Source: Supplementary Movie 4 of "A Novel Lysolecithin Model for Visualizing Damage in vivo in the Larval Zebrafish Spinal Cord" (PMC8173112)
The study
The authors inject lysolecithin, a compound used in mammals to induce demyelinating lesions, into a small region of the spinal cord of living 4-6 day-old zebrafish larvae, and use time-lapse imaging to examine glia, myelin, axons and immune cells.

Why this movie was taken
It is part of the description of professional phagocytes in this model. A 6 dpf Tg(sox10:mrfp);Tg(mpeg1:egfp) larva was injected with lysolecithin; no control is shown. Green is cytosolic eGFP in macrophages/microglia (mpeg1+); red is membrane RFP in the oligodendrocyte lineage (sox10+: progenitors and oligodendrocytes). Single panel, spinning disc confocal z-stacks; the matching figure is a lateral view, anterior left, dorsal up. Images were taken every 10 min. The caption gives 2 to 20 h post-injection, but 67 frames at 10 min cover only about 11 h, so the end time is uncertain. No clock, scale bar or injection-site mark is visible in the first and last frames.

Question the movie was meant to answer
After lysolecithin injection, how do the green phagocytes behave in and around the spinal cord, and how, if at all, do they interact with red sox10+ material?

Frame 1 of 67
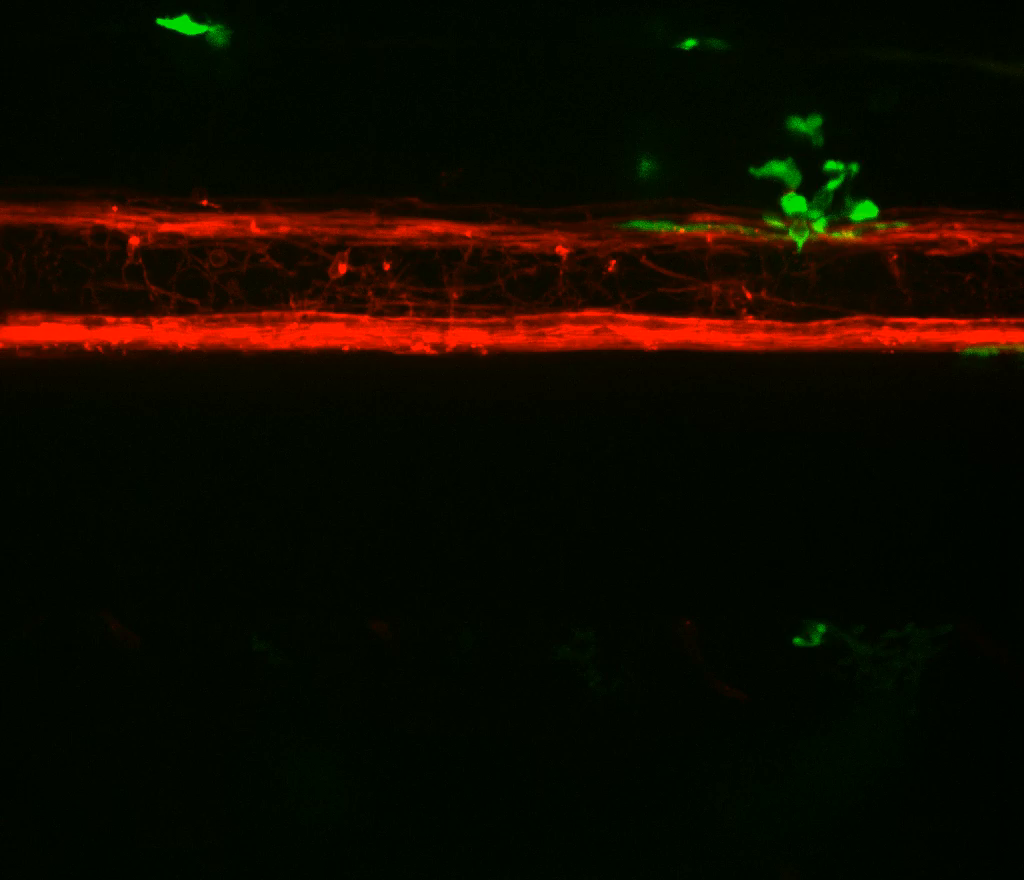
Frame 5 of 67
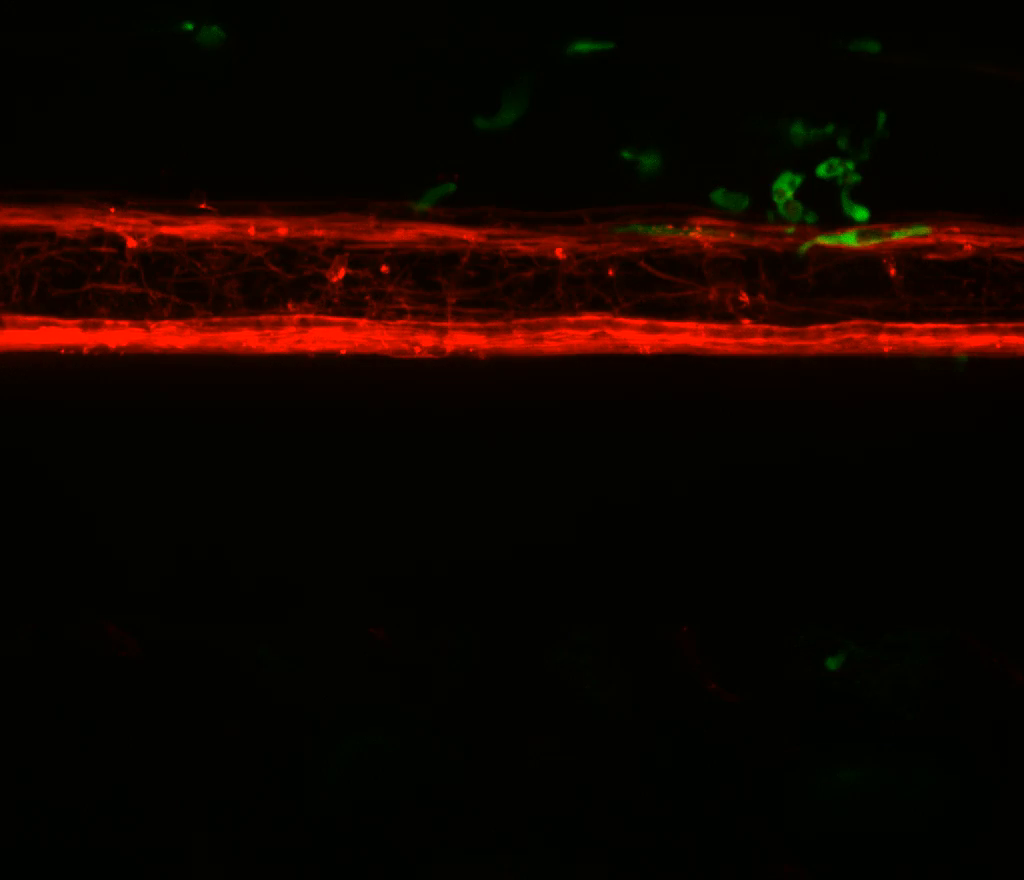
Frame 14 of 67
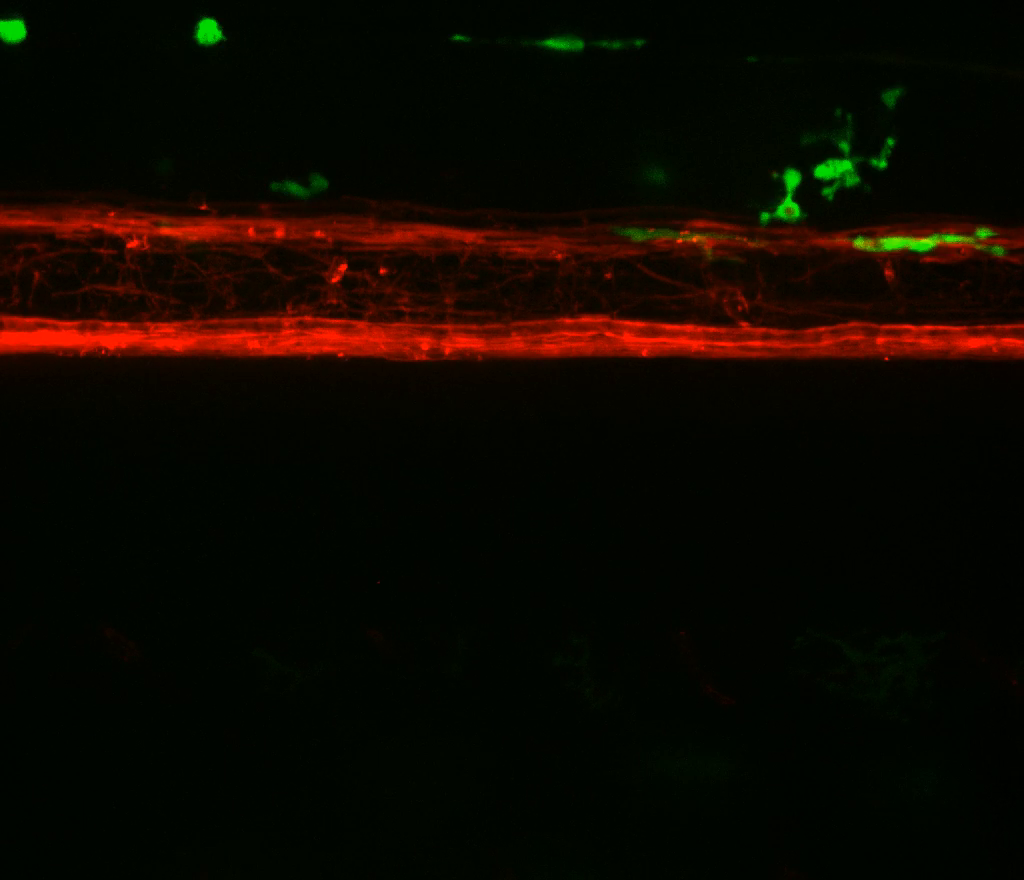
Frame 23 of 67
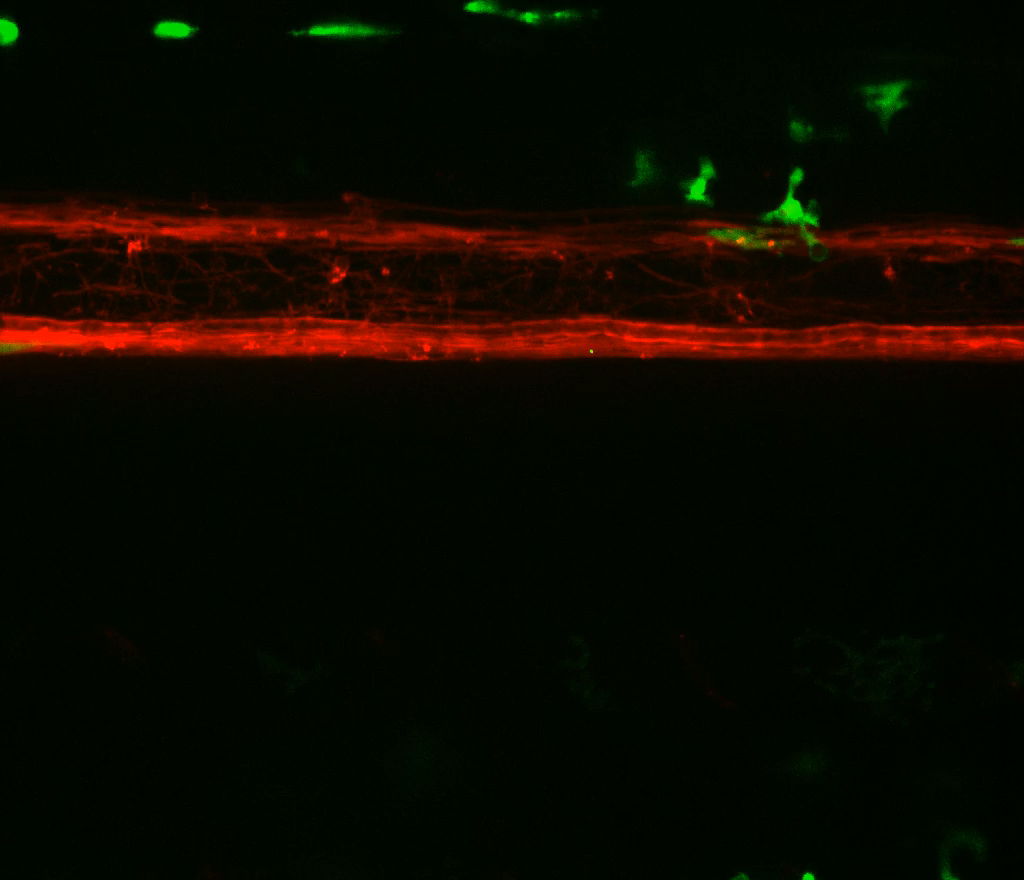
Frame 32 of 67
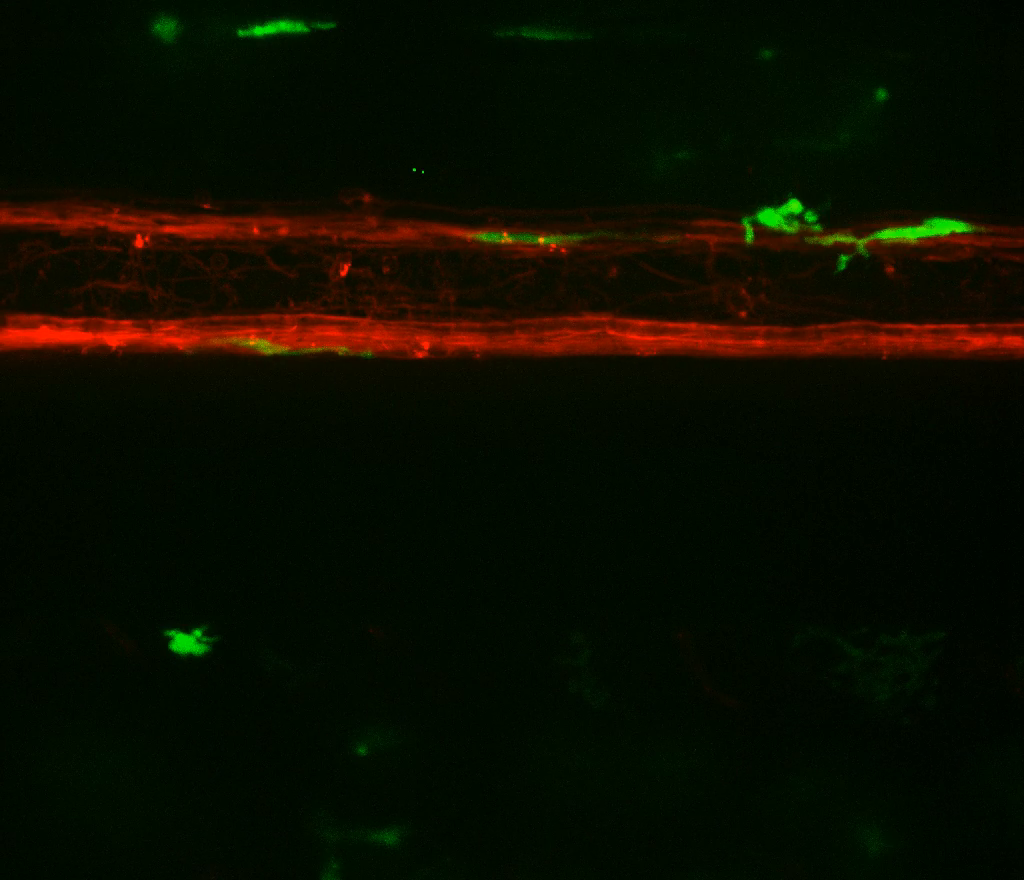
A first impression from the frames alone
A round sox10+-containing compartment may be pulled out of the cord by a phagocyte. Seen: in frames 1-2 a round GFP-poor compartment rimmed by mpeg1 signal overlies the dorsal tract, with a pointed tip below it. In frame 4 a cup-like mpeg1+ body lies at the tract's lower edge. By frames 5-6 a similar compartment with diffuse sox10+ content sits above the tract. Inference: this may be the end of an engulfment in which cargo is carried across the cord surface within 30-40 min, rather than digested where it was captured. The flattened view and 10 min gaps prevent certainty that it is the same compartment.

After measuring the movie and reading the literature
Immune cell's debris pocket moves above nerve tract
In one injured zebrafish larva, a round pocket rimmed by an immune cell seems to narrow and move from the upper nerve tract of the spinal cord to just above it, where it holds glial debris and later shrinks; whether it left the cord is not shown and looks unlikely.

The tests that would prove export, orthogonal views and a cord-surface marker, cannot be run on this flattened movie, and the one available check went against it. In the authors' Fig. 6B, which shows these same cells, the line that denotes the spinal cord spans the full panel height, so the upper vacuoles lie at a cord level. The upper edge of the sox10+ tract is not the cord surface; dye and sox10+ nuclei reach high dorsally in Fig. 2 and Movie 1.

What is seen is one event in one larva. In frames 1-3 a round GFP-poor compartment with a GFP rim overlies the dorsal tract, with a pointed tip below. In frames 5-6 a similar compartment lies about 29 px higher, above the tract, with a GFP fragment left below it. Drift is at most 4 px. Frame 4 shows the cup the first reader saw, and also a narrow GFP-dim lumen between the two positions. Its walls are clear below and above but weak at the waist, where contrast almost vanishes at y 220. Red at the upper site is at or near background in frames 1-3, rises in frame 4 and is clear in frames 5-8. I put identity of the two compartments at about 0.7 and exit from the cord at about 0.2. The chief rival to identity is that the early compartment left with the lower cup cell, which seems to become the elongated cell of frame 5.

The first reader contrasted transport with digestion at the place of capture. Here the compartment moves first, then stays put to frame 21, and its radius falls from 6-7 px (5 in frame 5) to 3-4 px, also when only dim frames are compared. This fits digestion, which is inferred. One measurement does not fit simple condensation: integrated red roughly doubles in a step between frames 11 and 12, so focus, encoding or added cargo may contribute. The early red content cannot be measured under the tract.

The paper reports the endpoint, sox10+ debris in these vacuoles at 3.6 hpi. The passages read do not describe the earlier position, narrowing, move or shrinkage. No other movie repeats it: 0 of 3, and none carries both reporters.

The nearest paper, PMC6402705, shows whole microglia squeezing through the zebrafish spinal boundary and carrying sox10+ debris. PMC4553390 shows spinal microglia transporting engulfed cargo. What remains new is small: one large phagosome that may narrow while its host cell's body already lies above. Original stacks of frames 1-6 would decide it.

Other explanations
1) Different compartments (about 0.3): the early one leaves with the lower cup cell, which seems to become the elongated cell of f5, itself with a vacuole. For: cup and tail positions are close; waist contrast is weak. Against: solid GFP and no hole above in f1-2, though a projection can hide one.
2) Movement within the dorsal cord, from the sox10+ tract to tissue just above it (about 0.5, compatible with identity): supported by the cord line in Fig. 6B, and by Fig. 2 and Movie 1, where dye and sox10+ nuclei reach high dorsally. The upper edge of the tract is not the cord surface.
3) Always in the needle track or beside the cord, overlapping in projection (about 0.3): dorsal needle entry is shown in Fig. 1. No orthogonal view.
4) Two-cell handover at f4 (about 0.3, overlaps 1-3): the cup separates from the cargo; outlines are not resolved.
5) Drift or green bleed-through: rejected. Nucleus: unlikely, since cytosolic GFP normally enters the nucleus (established knowledge) and red lies inside in a single plane.

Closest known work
Nearest: PMC6402705 (opened). In zebrafish pu1:gfp;sox10:mrfp larvae after root avulsion, microglia squeeze through the spinal boundary with an hourglass shape, take up mRFP+ debris and carry it, including back into the cord. Same: reporters of the same kind, hourglass shape, debris carriage. Differs: whole cells cross, shown by rotated stacks and a gfap boundary; here only one large compartment narrows and no boundary is shown.
PMC4553390 (opened): spinal microglia form cup-tipped phagosomes (10 um) and transport AnnexinV+ cargo away over about 2 h. This already covers moving cargo before or during digestion.
PMC10820749 (opened): Mueller glia and microglia exchange or wrestle for dying cells in the retina; relevant to the two-cell rival.
Left as new: only the possible narrowing of one large phagosome beside an already placed cell body, n = 1.

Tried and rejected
Crossing of the cord surface as the leading reading: lowered after Fig. 6B's cord line. Unbroken f4 lumen: weakened by wall contrast. Pure condensation: integrated red rises in a step. Drift as cause. Green bleed-through. Tract gap as puncture site: red is dimmer around x 745-820 from f1 to f16, but too broad to place it. Automatic ring search was unreliable in f1, f3 and f4. Repeats in Movies 2-3: none. Searches for corpse dragging or wound export: no closer paper.

